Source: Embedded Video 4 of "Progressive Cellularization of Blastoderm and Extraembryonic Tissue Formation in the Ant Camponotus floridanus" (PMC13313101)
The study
The authors film living carpenter ant embryos to see how the blastoderm becomes cellular and how the extraembryonic tissues (amnion, serosa, trophocytes) form and behave.

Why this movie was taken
It follows the amnion in one embryo in lateral view. No mutant or drug treatment is described. The embryo was injected before cellularization with LifeAct-mCherry protein, which labels filamentous actin and so shows cortical actin and cell outlines (grayscale). Cyan is pseudocolour added by hand to mark the amnion, not a second marker. Single panel; confocal, 20X objective, 30-40 z-sections at 2 µm steps, about 20°C; whether frames are projections or single planes is not stated. One frame every 10 min; the printed clock (read as hours:minutes, zero point not stated) runs from 09:20 to 17:30. The paper's figures have anterior left and dorsal up; this is likely here too. No scale bar.

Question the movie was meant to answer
How do the shape, extent and position of the cyan-marked amnion change over time relative to the neighbouring tissues?

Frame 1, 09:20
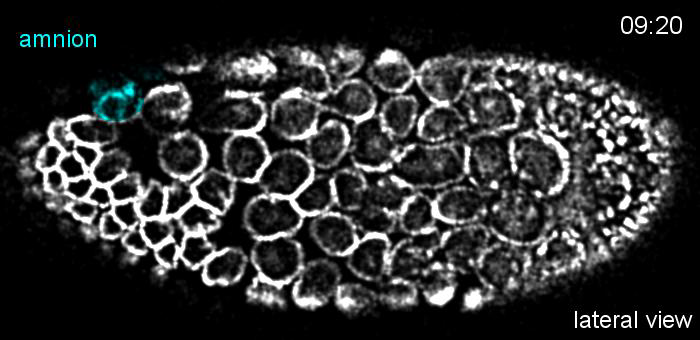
The carpenter ant embryo has already divided much of its blastoderm into cells, and tissues with very different architecture lie side by side. LifeAct-mCherry reports filamentous actin, so the cell cortex stands out. A wider movie matches this embryo cell for cell and shows that we see an optical section through roughly the middle half of one flank, with both egg poles outside it. Toward the anterior and along the ventral flank, small polygonal cells share continuous actin-rich borders, the edge of a larger cohesive epithelium; this is probably embryonic tissue. Across the middle, much larger, rounded cells touch only in places at this depth, so adhesion there is probably weak. They could be trophocytes or other extraembryonic cells, or bacteriocytes, the cells that house Blochmannia in this ant; actin alone cannot tell. Behind them lies a belt of dense actin puncta without closed outlines, perhaps surface not yet divided into cells.

In insects generally, the serosa spreads around embryo and yolk, while the amnion typically borders the embryonic rudiment and covers its ventral side. In Hymenoptera the amnion is often reduced, without an amniotic cavity (PMC9574626). Here the hand-marked amnion is a small cluster, about one clear outline wide, on the dorsal side roughly a third of the way along the egg, between the small-cell epithelium and the large round cells, and already against the nearest one. The movie asks whether this tissue stays put, expands or migrates over its neighbours, and whether its cells flatten, stretch or multiply as it does so.

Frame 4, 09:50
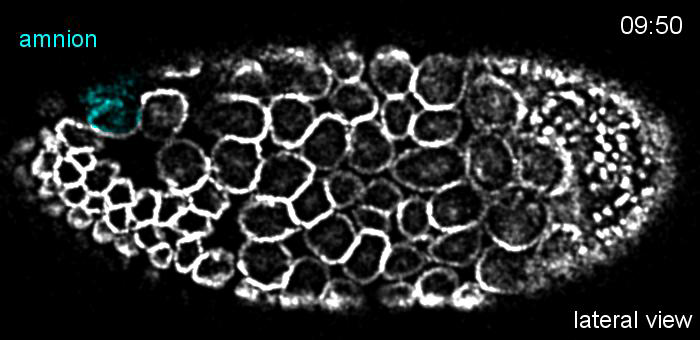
The large central cells are settling into closer contact. In the middle of the embryo a cell shifts anteriorly and meets its rounder neighbour by 09:50, closing the gap between them, while other rounded cells become more angular along shared, actin-rich borders. Adhesion may be strengthening, or crowding may be pressing the cells together; two apposed cortices would also add their LifeAct signals. My earlier inference of weak adhesion was therefore too strong, although gaps persist.

Toward the posterior, several large cells gain clearer, more continuous actin outlines over successive frames. Their cortices may be maturing, but cells moving into the imaged depth could look the same. The belt of actin puncta behind them remains, so that region still differs in organisation.

The amnion stays between the small-cell epithelium and the nearest large cell, touching both, and has not spread over either. Its distinct ring of actin gives way to a fainter, broader mesh, possibly because its cells are starting to flatten or because a different part of their cortex is now in view.

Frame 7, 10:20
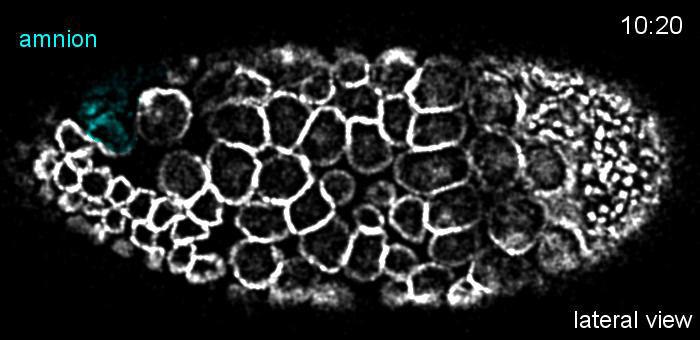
The large central cells keep packing into a more epithelium-like sheet, but not uniformly. In the dorsal middle, curved outlines straighten into shared, actin-rich borders that meet at corners, and near the anterior epithelium two large cells and a small epithelial cell close a narrow cleft to form one three-way contact. This persistent, stepwise sealing fits growing adhesion and cortical tension, although crowding could contribute.

Several small round cells amid the sheet instead show shrinking profiles and stay loosely attached. They may be constricting or sinking below their neighbours; moving out of the imaged depth would look the same, and actin cannot tell whether they differ in fate.

The amnion begins to change shape and place: its lower edge slides along the small-cell epithelium into the empty space beside it, while its early contact with the large cell behind it thins and starts to part from 10:00. A faint fringe reaches dorsally and posteriorly. Early spreading is possible, but the margin is hand-drawn and this fringe is weak. The posterior puncta persist without resolving into closed cells.

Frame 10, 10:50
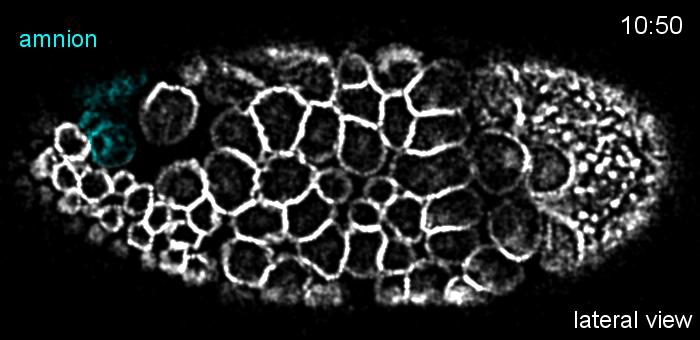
The central cells keep sealing into a sheet, and the small round cells are now being drawn in. One of them, loosely attached before, meets its anterior neighbours by 10:40 and shares an actin-rich corner with them at 10:50. These small cells persist with little further shrinkage, which weakens my suggestion that they were sinking out of the layer. Dorsally, a domed cell becomes a wedge with straight, bright sides, as expected where adhesion and cortical tension balance. Its anterior neighbour shrinks in profile and rounds on its free side, so packing is not uniform; descent out of the imaged depth is possible.

The amnion's dorsal fringe persists and becomes denser, supporting early dorsal-posterior spreading. Its lower part, however, again shows a rounded cell outline, so flattening is not established there. An actin-poor gap now clearly separates it from the large cell behind it, which it touched at the start.

Posteriorly, large cells now press together along a crisp curved border, while the puncta behind them remain unresolved.

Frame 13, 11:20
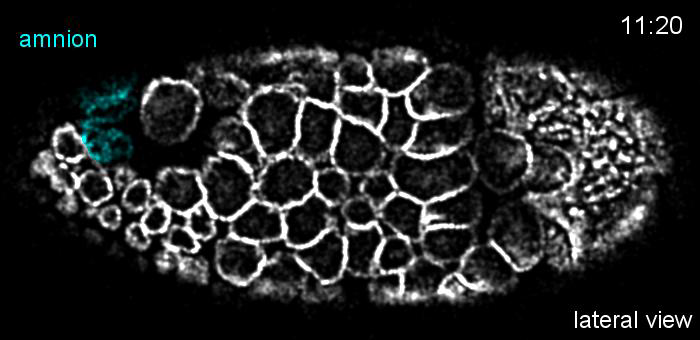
The posterior actin is being remodelled rather than building cell outlines. Its puncta rearrange so much every 10 min that few can be followed. Short rows, already present dorsally at 10:50, are more widespread by 11:20, yet no closed cell borders form. This weakens my suggestion that they are immature cells; actin-rich folds or protrusions on a broad, still poorly partitioned surface are more likely.

The anterior ventral cells lose some shared borders in this section and appear as separate rings with gaps between them by 11:20. The wider movie of the same embryo shows them still joined in a closed sheet at the surface at this time, so the section probably cuts their rounded inner parts, below the level where they touch. The epithelium is cohesive; it has not come apart. The central sheet stays sealed, and one small round cell now has strong, angular borders with its neighbours.

The amnion's dorsal fringe and lower cell now join as a more continuous actin mesh. The tissue is consolidating in place, with little net advance; the large cell behind it remains separate, now with a complete cortical ring.

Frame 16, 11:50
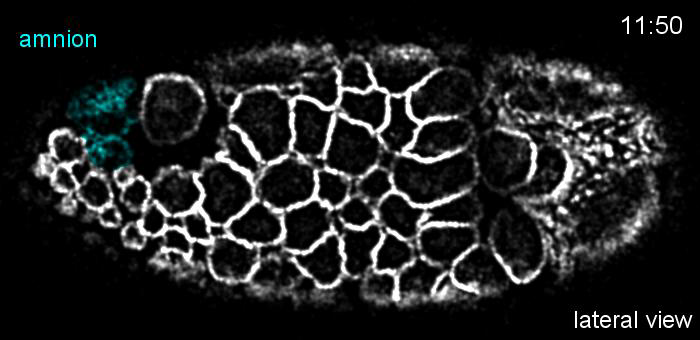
The posterior surface is becoming subdivided. Its actin puncta clear first from the ventral side, where an actin-poor domain bounded by a broad rim enlarges from 11:30, and then from smaller dorsal patches. By 11:50 the remaining puncta form a band between them. The wider movie shows two broad domains emerging at the surface at the same time, so this is real remodelling and not just a change of depth. Large compartments are probably bulging outward, so that the section cuts their interiors instead of their folded surfaces.

Two small round cells behind the large isolated cell fade by 11:40, and their polygonal neighbour extends anteriorly into the space. For these cells, sinking or constricting out of the layer is plausible again, while small cells deeper in the sheet stay and become angular. The anterior ventral cells show shared borders again, as expected if only their cut level had changed.

The amnion's dorsal part widens anteriorly from 11:40, above the anterior epithelium. This revises my dorsal-posterior spreading: the net extension is now anterior, still modest, with the lower part in place.

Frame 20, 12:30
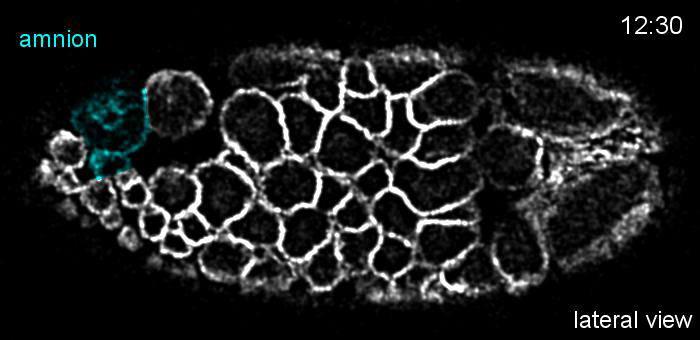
The amnion closes the gap to the large cell behind it and renews the contact it had at the start. It nearly touches this cell at 12:00 and shares a distinct actin-rich border with it from 12:10. Its dorsal part becomes a single rounded domain that, from 12:10, holds a small actin ring, perhaps around a nucleus or vesicle; this suggests one large cell. The smaller lower cell shrinks against the small ventral cells. The anterior edge does not advance, so the anterior extension I proposed has not continued; growth is now posterior. Swelling, cell flattening or movement of this cell down from the dorsal side could produce this.

Posteriorly, the dorsal compartment becomes one broad, actin-poor domain like the ventral one, squeezing the puncta into a narrow band aligned along the embryo. This supports bulging domains with folded surface, or a furrow, between them. The small cell in front of the band collapses progressively to a slit against its large neighbour and narrows at the surface too in the wider movie, so compression or constriction is likelier than a simple change of depth. The central sheet largely keeps its contacts.

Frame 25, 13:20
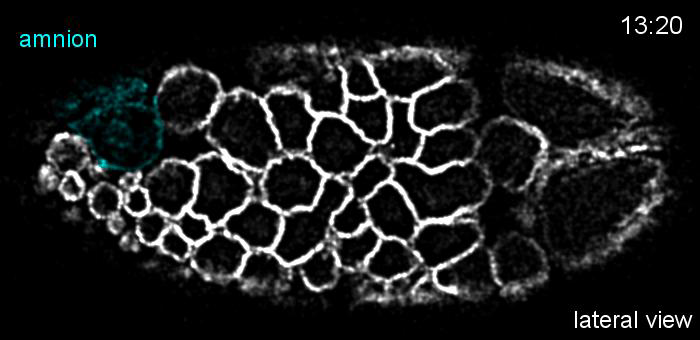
The amnion is enlarging in place and pressing backward. Its posterior edge advances steadily and bulges into the space above the ventral cells. The smaller lower cell continues to shrink to a stalk and then a bright remnant, and is lost within, beneath or beside one smooth outline by 13:20. The large domain above it takes over this ventral position; its internal actin ring is clear at 12:50, so this is probably the same cell moving down and enlarging. A weak dorsal mesh also reaches farther anteriorly, so spreading may be two-sided. Flattening, swelling or inflow of existing cells seems likelier than proliferation, since no division is visible.

The large cell behind the amnion shifts posteriorly as the central sheet's leading cell moves toward it. They touch by 13:10 and share an actin-rich border by 13:20, so the once-isolated cell now bridges amnion and sheet. The amnion may be pushing it, but the sheet's own approach suggests that cell movement or adhesion contributes. A thin cell wedged beneath this leading cell narrows further.

Posteriorly, the puncta resolve into a narrow, nearly continuous double line between the two broad domains. This favours closely apposed cell surfaces, or a deep furrow, over simple surface folds. The cell at its anterior end gains a rounder, more complete cortex.

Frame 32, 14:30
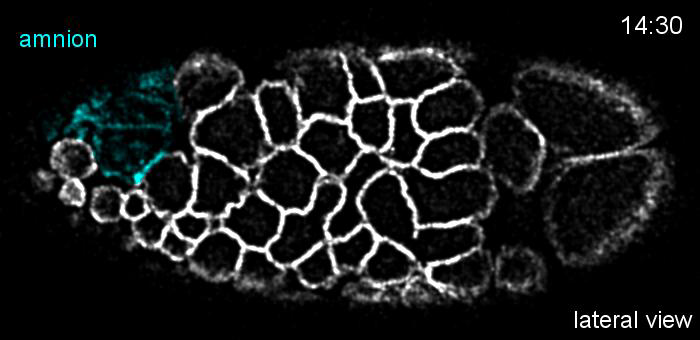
The amnion gains a second large compartment above the domain I followed before. The lower compartment continues the earlier rounded domain, again with an internal actin ring at 14:00 to 14:20. Its arched upper cortex flattens into a straight border by 13:50, as tissue dorsal to it expands into an outlined compartment. This looks more like two cells pressing together, the upper one perhaps arriving from the dorsal side, than division. From 14:00 the lower end wedges down against the ventral cells, with strong actin along its contact with the larger one, probably a newly sealed junction.

The large cell behind the amnion shifts posteriorly and dorsally, its contact with the sheet's leading cell lengthening into an oblique border. The amnion's dorsal part stays against it as it retreats, so pushing is plausible, though the sheet could also be pulling. The thin cell beneath the leading cell closes to a single line by 13:40, having constricted or left the imaged depth.

Posteriorly, the double actin line narrows stepwise into a single border between two giant, closed compartments, strengthening the case for tightly apposed cells. A smaller ventral cell beside them loses profile here but keeps its size at the surface in the wider movie, so it is leaving the section or narrowing at depth.

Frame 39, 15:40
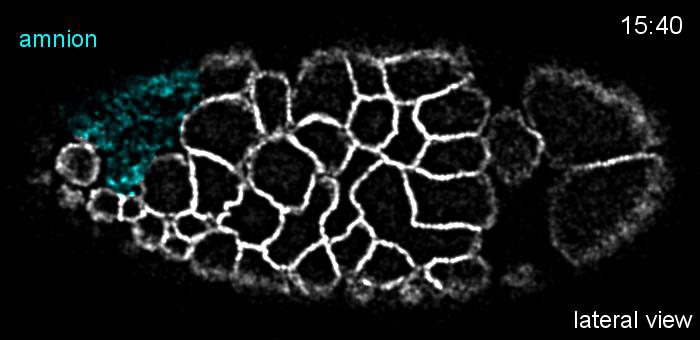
The amnion keeps spreading posteriorly, and its internal organisation becomes harder to resolve. The straight internal border persists in fainter form to about 15:00, breaks into short curved lines by 15:20, and is replaced by a dense actin mesh at 15:40. The compartments may be flattening, so that the image skims their cortex face-on instead of cutting across it, though a local depth change could contribute; border loss by fusion is not shown. The strong contact with the larger ventral cell, present since 14:00, holds to about 15:30 and then weakens, so it was a junction of limited life or has shifted in depth. The lower tip reaches the small ventral cells.

The once-isolated dorsal cell retreats ahead of the amnion until it meets the sheet's columnar cell by 15:20, closing the dorsal cleft, and is fading toward the dorsal margin by 15:40. The amnion reaches the sheet's leading cell from about 15:30, and this cell starts to replace the dorsal cell as its posterior neighbour. Pushing remains plausible.

Within the sheet, a central cell broadens as its dorsal-posterior neighbour narrows. Posteriorly, the small ventral cell fades to haze but remains whole at the surface in the wider movie, so it is not sinking; it occupies the outer part of the cleft beside the giant compartments, which keep their shared border.

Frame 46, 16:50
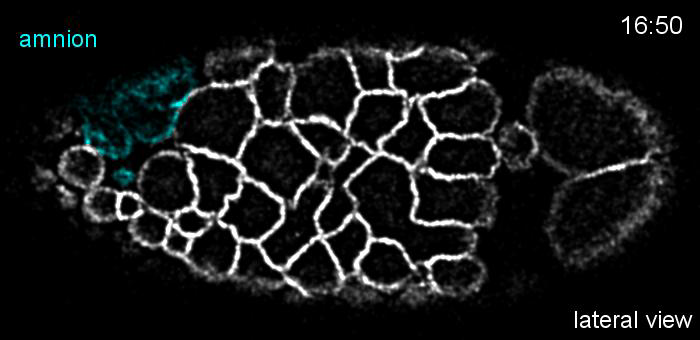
The amnion stops advancing and withdraws from its ventral neighbours, at least at this depth. Its lower part narrows to a stalk by 16:20, separates as a small profile by 16:40 and shrinks further, while the main body draws dorsally and leaves an actin-poor gap. The marked profile is largest around 15:50 to 16:20 and has lost about a quarter by 16:50. As the mesh thins, curved internal outlines return, so lasting flattening or fusion is unlikely. The amnion could be contracting, or spreading over a surface outside the imaged depth. Its posterior contact is now with the sheet's leading cell, which edges forward and weakens my pushing idea; the former dorsal neighbour is reduced to haze at the margin.

The sheet keeps tightening: the central round cell's arched border straightens into angular junctions, and its dorsal-posterior neighbour narrows. At this cell's lower corner the border gaps at 16:30, nearly closes at 16:40 and gaps again at 16:50. The corner stays joined at the surface in the wider movie, so the parting is limited to this depth and is not fusion.

The cell in front of the giant posterior compartments shrinks steadily to a small ring here but persists as a larger, elongated cell at the surface. It is narrowing toward its inner end or moving outward, not sinking, while the giants' shared border holds.

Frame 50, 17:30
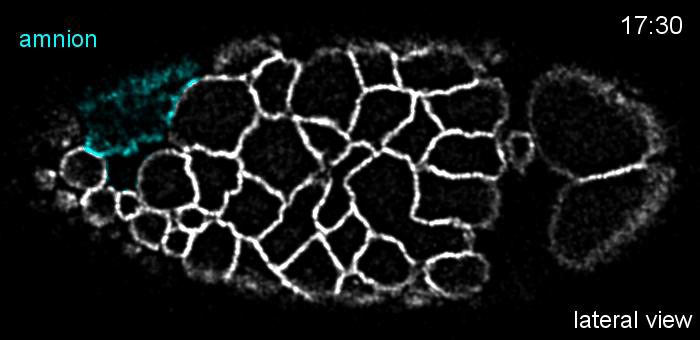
The amnion stops breaking up and settles into a compact dorsal pad. Its curved internal outlines give way to an even actin mesh by 17:20, and by 17:30 a straight, actin-rich lower edge runs from the small ventral cell toward the sheet's leading cell. It may be flattening again under tension along this edge, though a local depth change could alternate mesh and outlines. The detached profile below fades by 17:10; faint marking on cells lining the gap suggests amnion there, outside the imaged depth. The leading sheet cell has broadened forward and keeps an actin-rich border with the amnion, further weakening my pushing idea; the dorsal cell that the amnion first touched is only haze at the dorsal margin. Over the whole movie, the marked profile grows about threefold net, after a larger peak, without covering the embryo.

In the sheet, the corner that gapped at 16:30 keeps closing and parting at this depth, open at 17:20 and closed at 17:30, so junctions there are labile below an intact surface contact. The small gap where four cells meet above it pinches shut while the adjoining slender cell's dorsal tip rounds out. The small ring cell keeps shrinking, squeezed between the sheet's posterior edge and the giant compartments, yet still spans this cleft at the surface in the wider movie.

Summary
In this carpenter ant embryo, loosely touching cells reorganise into sharply different tissues while the amnion grows locally beside them. LifeAct-mCherry shows where cortical actin outlines each cell. A wider movie that matches this embryo cell for cell shows that the view is an optical section through about the middle half of one flank, without the egg poles. At 09:20 the large central cells are mostly round with gaps. By 12:30 many share straight, actin-rich borders, and the sheet continues tightening through 17:30, probably through adhesion and cortical tension, with crowding contributing. Some small cells shrink or fade, but two of those in the posterior cleft persist at the surface.

Behind the sheet, a belt of dense actin puncta gives way from about 11:30 to two broad, actin-poor domains. The band between them narrows to a shared border by 14:30. The small anterior ventral cells belong to a closed epithelium, although the section often cuts them as separate rings.

The amnion starts as a small dorsal cluster against the nearest large cell, parts from it between about 10:00 and 10:50 and regains contact at about 12:10. A second large compartment appears above the first by 13:50. The amnion meets the sheet's leading cell from about 15:30, withdraws ventrally from about 16:20, and ends as a compact dorsal pad.

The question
The movie answers this partly. The marked amnion enlarges from a cluster about one cell outline wide (09:20) to a multi-compartment tissue reaching the ventral cells (14:30), peaks at about four times its starting profile around 16:00, then loses about a quarter to become a dorsal pad with a straight lower edge (17:30). It stays on the dorsal side, about a third of the way along the egg. Its posterior edge advances until about 16:00. Its posterior neighbour changes from the once-isolated dorsal cell (12:10 to about 15:30) to the sheet's leading cell, and its ventral contacts are temporary. It does not visibly cover the embryo. Flattening, swelling or arrival of cells from the dorsal side is likelier than proliferation; one large cell with an internal ring can probably be followed from 12:10 to 14:20, but none throughout. The hand-drawn margin and the limited depth of the section leave its true area, cell number and any spread outside this depth unresolved.

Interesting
1. Posterior actin puncta are replaced by two giant compartments (10:50, 12:30, 14:30), at the surface as well as in this section. The puncta may be folded membrane or protrusions used up as large cells bulge and meet. The transition is clear, but its mechanism is uncertain. A membrane marker with full z-stacks, plus nuclear labelling, would test whether each is one cell.

2. Small cells at the sheet's edge shrink in section, including the ring cell before the giant compartments (14:30 to 17:30), while others become angular members of the sheet. The ring cell and its ventral neighbour remain at the surface, which argues against sinking and for narrowing at depth or displacement outward. Three-dimensional tracking would distinguish these.

3. Amnion actin alternates between outlines and mesh, ending with a straight, actin-rich lower edge (14:30, 17:30). This could be a contractile margin, but confidence is low because depth may contribute. Laser cutting the edge and measuring recoil, with myosin labelling, would test tension.

